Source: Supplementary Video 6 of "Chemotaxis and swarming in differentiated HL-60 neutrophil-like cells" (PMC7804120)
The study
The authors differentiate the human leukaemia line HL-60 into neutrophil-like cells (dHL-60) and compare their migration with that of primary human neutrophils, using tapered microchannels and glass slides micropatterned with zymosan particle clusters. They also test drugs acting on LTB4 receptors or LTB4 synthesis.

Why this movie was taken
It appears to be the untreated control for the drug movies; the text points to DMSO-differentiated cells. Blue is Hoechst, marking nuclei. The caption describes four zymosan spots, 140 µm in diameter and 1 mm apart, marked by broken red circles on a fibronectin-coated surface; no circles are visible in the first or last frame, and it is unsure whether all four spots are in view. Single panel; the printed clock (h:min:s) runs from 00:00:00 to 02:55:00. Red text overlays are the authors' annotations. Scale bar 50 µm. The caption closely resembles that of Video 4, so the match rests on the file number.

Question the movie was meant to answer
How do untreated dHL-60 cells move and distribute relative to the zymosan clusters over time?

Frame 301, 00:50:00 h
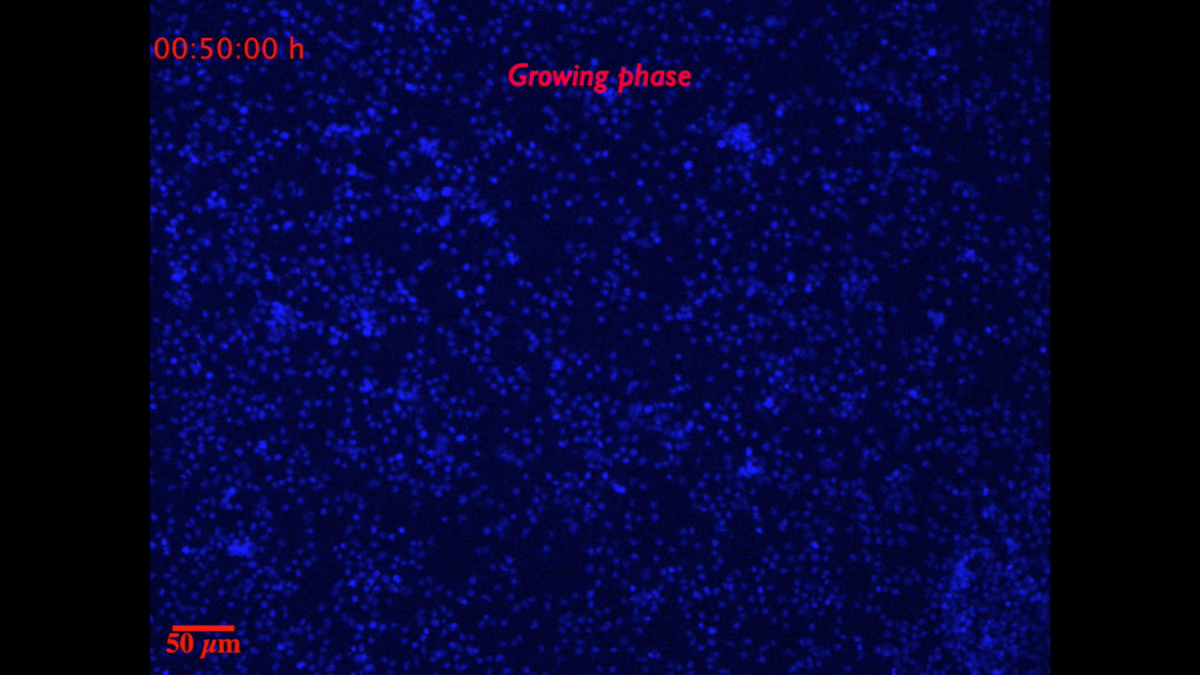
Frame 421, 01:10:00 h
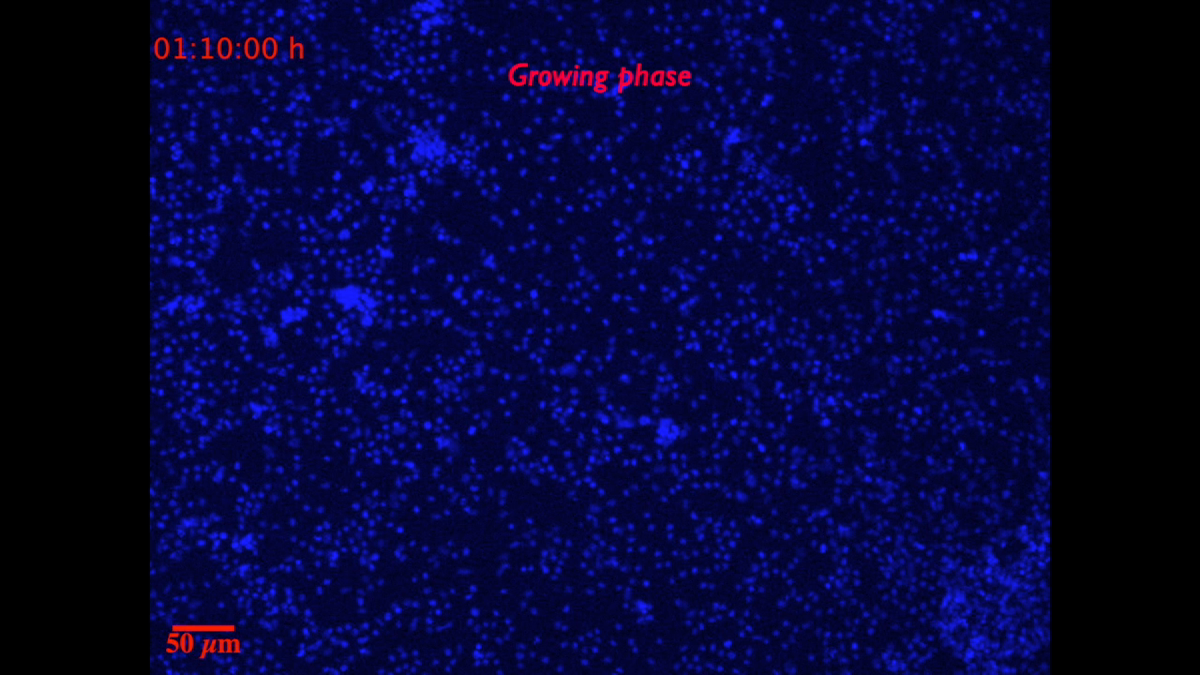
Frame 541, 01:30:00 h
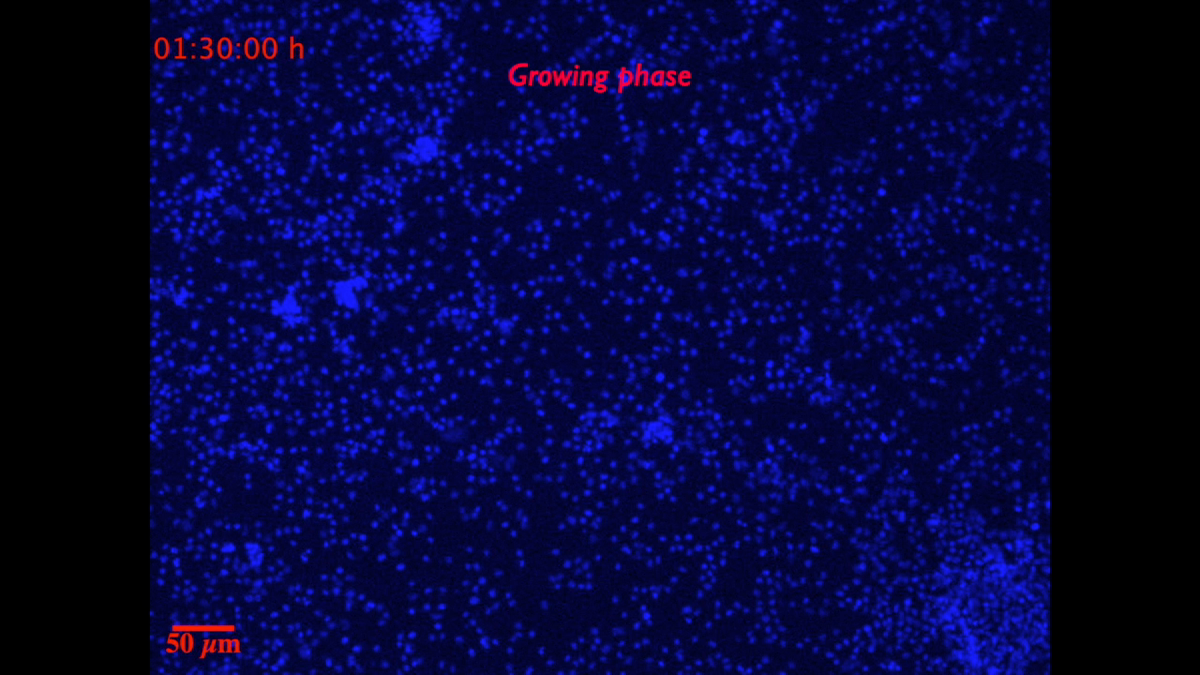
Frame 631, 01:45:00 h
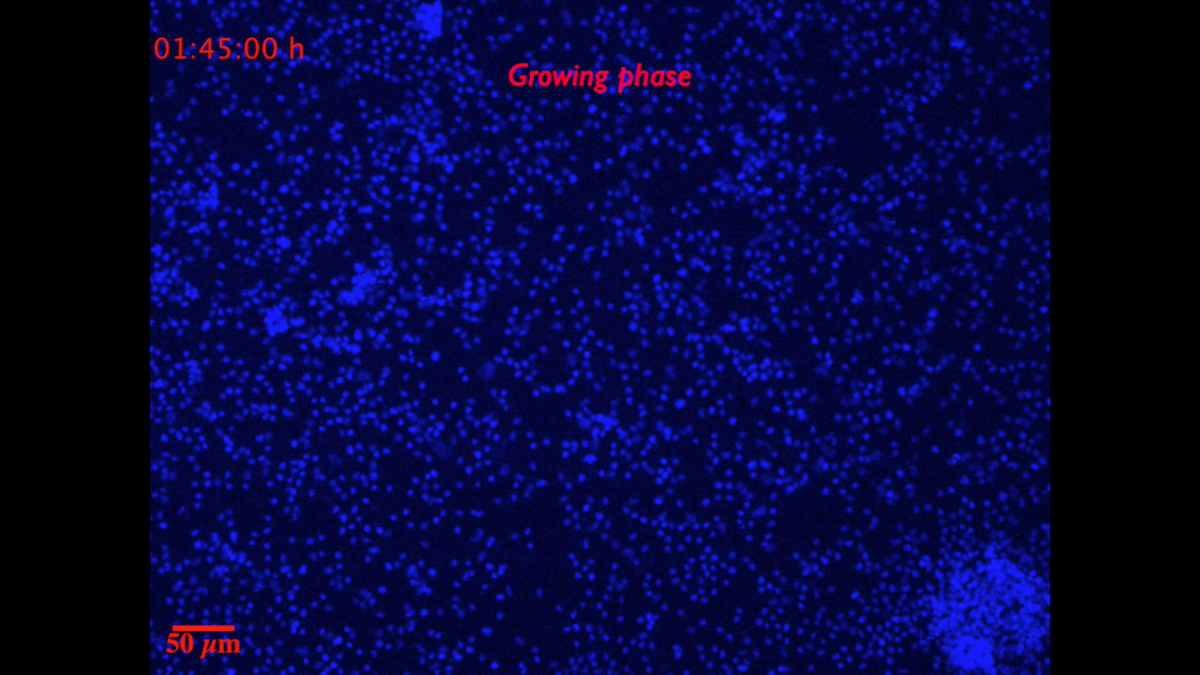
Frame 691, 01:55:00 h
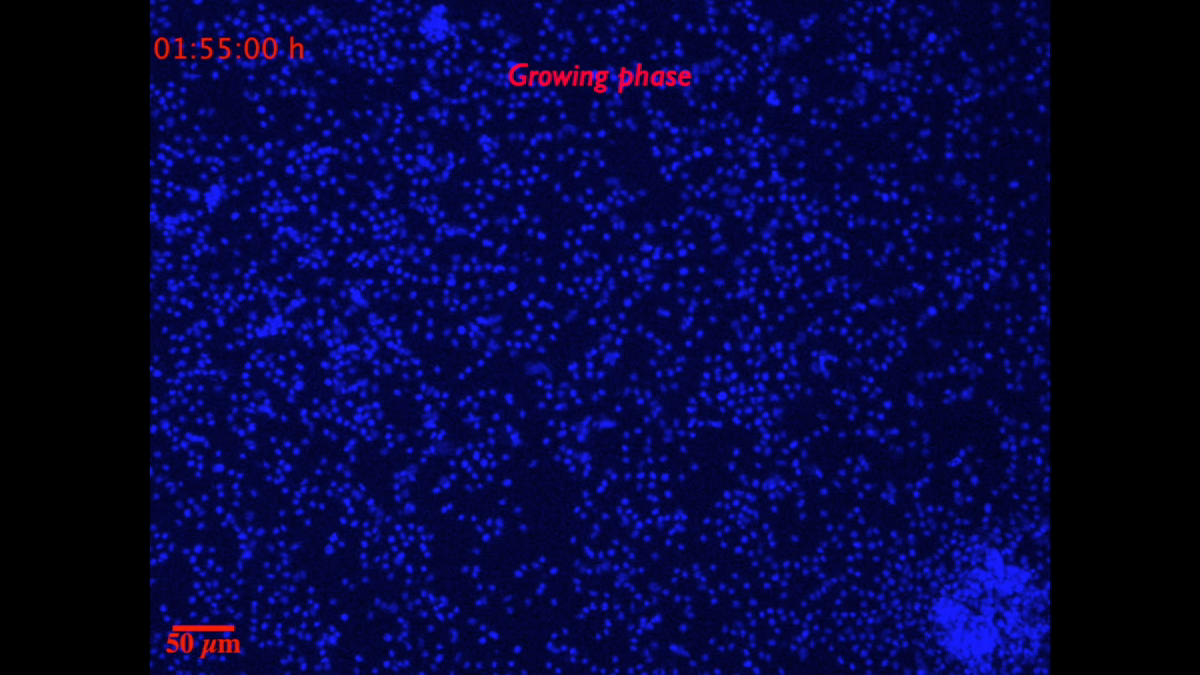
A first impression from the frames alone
Two off-target gathering sites stay in nearly the same places for about two hours while their clumps tighten and loosen. Seen: compared across all the close-ups, clumped or looser groups of nuclei recur at two nearly fixed positions, roughly 60-70 µm apart. They begin at about 35-45 min, are most solid at 70-95 min, and remain as weaker groups at several later times, including 115-130, 140 and 150-155 min. Their centres vary by only about one or two cell diameters, although neighbouring cells are exchanged. This weakens my notes' claim that dissolving clumps make an anchor unlikely: the clump can dissolve while the site stays attractive. Inference: a few stray zymosan particles, dying cells or a persistent signalling cell could repeatedly recruit cells below the threshold for a sustained swarm. The late groups are loose, and in a dense field some will match by chance.

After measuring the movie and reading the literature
Neutrophil-like cells briefly clump away from targets
In one movie, neutrophil-like cells clumped for about an hour at several nearly fixed spots away from the zymosan target and then dispersed, but only two of seven such spots stayed slightly crowded afterwards, so a lasting pull is not shown.

What cannot be settled comes first. Nothing in this movie marks zymosan, death or the seed of a clump, there is no zymosan-free field, and images are 5 min apart (36 distinct images), so neither the cause of the clumps nor cell exchange can be tested. The closest untreated control, S4, has no lasting off-target clump by the same detector.

The early observation holds. Two neighbouring off-target clumps stand out in averages over 35-60 and 65-100 min and score above 96-100% of random positions in most frames from 35 to 105 min. A stays within a radius of gyration of 9 px; B wanders more, 15 px, with 29 px net. Field shift between frames is small.

They are two of several. Twelve off-target tracks were linked in this movie, 4 of them already present by 15 min. C, D, E and F also rise and fall, and one clump at the top edge lasts to the end.

The claim that the site outlives its clump is weak. Only 2 of 7 early interior sites, A and B, are denser than about 97% of positions over 135-175 min; the other five are not. The tests are uncorrected. A's excess is largely in the frames the first reader listed; six other late frames give 0.19 for A and 0.045 for B. B is at or below background at 110-130 min. A single rise and fall fits better than repeated tightening and loosening. A small spot at (215,197) does persist late, but it was chosen from the late images.

Two explanations stay close. Gathering in place is favoured by the slow build-up of C and E after nuclei counts had plateaued. Aggregates brought in with the suspension are favoured by the clumps present at the first frame here and in the MK-886 movie, by the compact F, and by the lack of any rise in separate nuclei at A. Under BLT1/2 antagonists 4 of 5 tracks ended by 45 min, but one field per drug says nothing about LTB4.

The source paper describes cells moving in and out of swarms at the target, and its text and Figs 1, 5, 6 and 8 do not discuss off-target clumps. Neutrophil clusters that form, dissipate and re-form are described in zebrafish wounds. What remains new is only this behaviour in one dHL-60 field. Fluorescent zymosan, a death dye, faster imaging and zymosan-free wells would decide between the explanations.

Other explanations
1. Aggregates that arrive with the cell suspension, settle or stick, and later loosen: about 33%. For: clumps at (240,550) and (373,334, near B) from 0 min in S6 and a large one at 0 min in S8; 4 of 12 tracks begin by 15 min. Against: C and E build up over 20-30 min, after nuclei counts had plateaued near 2,100.

2. Lasting anchors such as stray zymosan, as the reader suggests: about 12%. For: A and B keep a modest late excess; the top-edge clump persists to 175 min; zymosan was washed but residue is possible. Against: 5 of 7 early sites keep none; A's excess is largely in the reader-chosen frames (0.19 in the others); B is at or below background at 110-130 min.

3. Drift, shading or display artefact: under 3% for the early clumps. Uneven light does bias a naive late test, hence the local null.

4. Chance crowding: excluded for 35-105 min; not excluded for most late frames.

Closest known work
PMC8298094 (Isles et al. 2021; passages opened) is nearest: in 14% of wounded zebrafish larvae, short-lived neutrophil clusters (under 1 h) formed and dissipated several times, with re-formation; other larvae had persistent swarms. Same: clusters that form and dissolve. Differs: in vivo, at a wound, real neutrophils.

PMC9038224 (review; passages opened): cells leave clusters and re-route to others during transient swarming in mouse tissue. Not HL-60 on glass.

PMC7804120 (source; opened): dHL-60 move in and out of swarms at zymosan; no off-target sites described.

Search listing only, not opened: PMC6856356 (receptor trafficking and cluster dispersal in zebrafish) and PMC4965216 (CD13 and homotypic aggregation of human neutrophils), a check.

Left as new: only that short-lived off-target clumps occur at nearly fixed places in one dHL-60 field on fibronectin. Seven searches found no paper on this; that is a limited search.

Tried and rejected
Stage drift by cross-correlation: small after the first step, but no usable peak at 30-min lag, so slow drift is judged only from the clumps. Whole-field early-late correlation: positive in S6 (0.23-0.30) and as high in S7 and S8 (0.21-0.28), so not evidence for anchored sites. Nuclei counts in discs: show no clump at A. Patch correlation for cell exchange: no difference from background. Phase correlation with a library option failed and was replaced. Needed but not run: time-shuffled clump positions; the same late test on sites in S7 and S8. Cannot be run: single-cell tracking, identity of what lies at the sites, drug dependence (one field per drug).

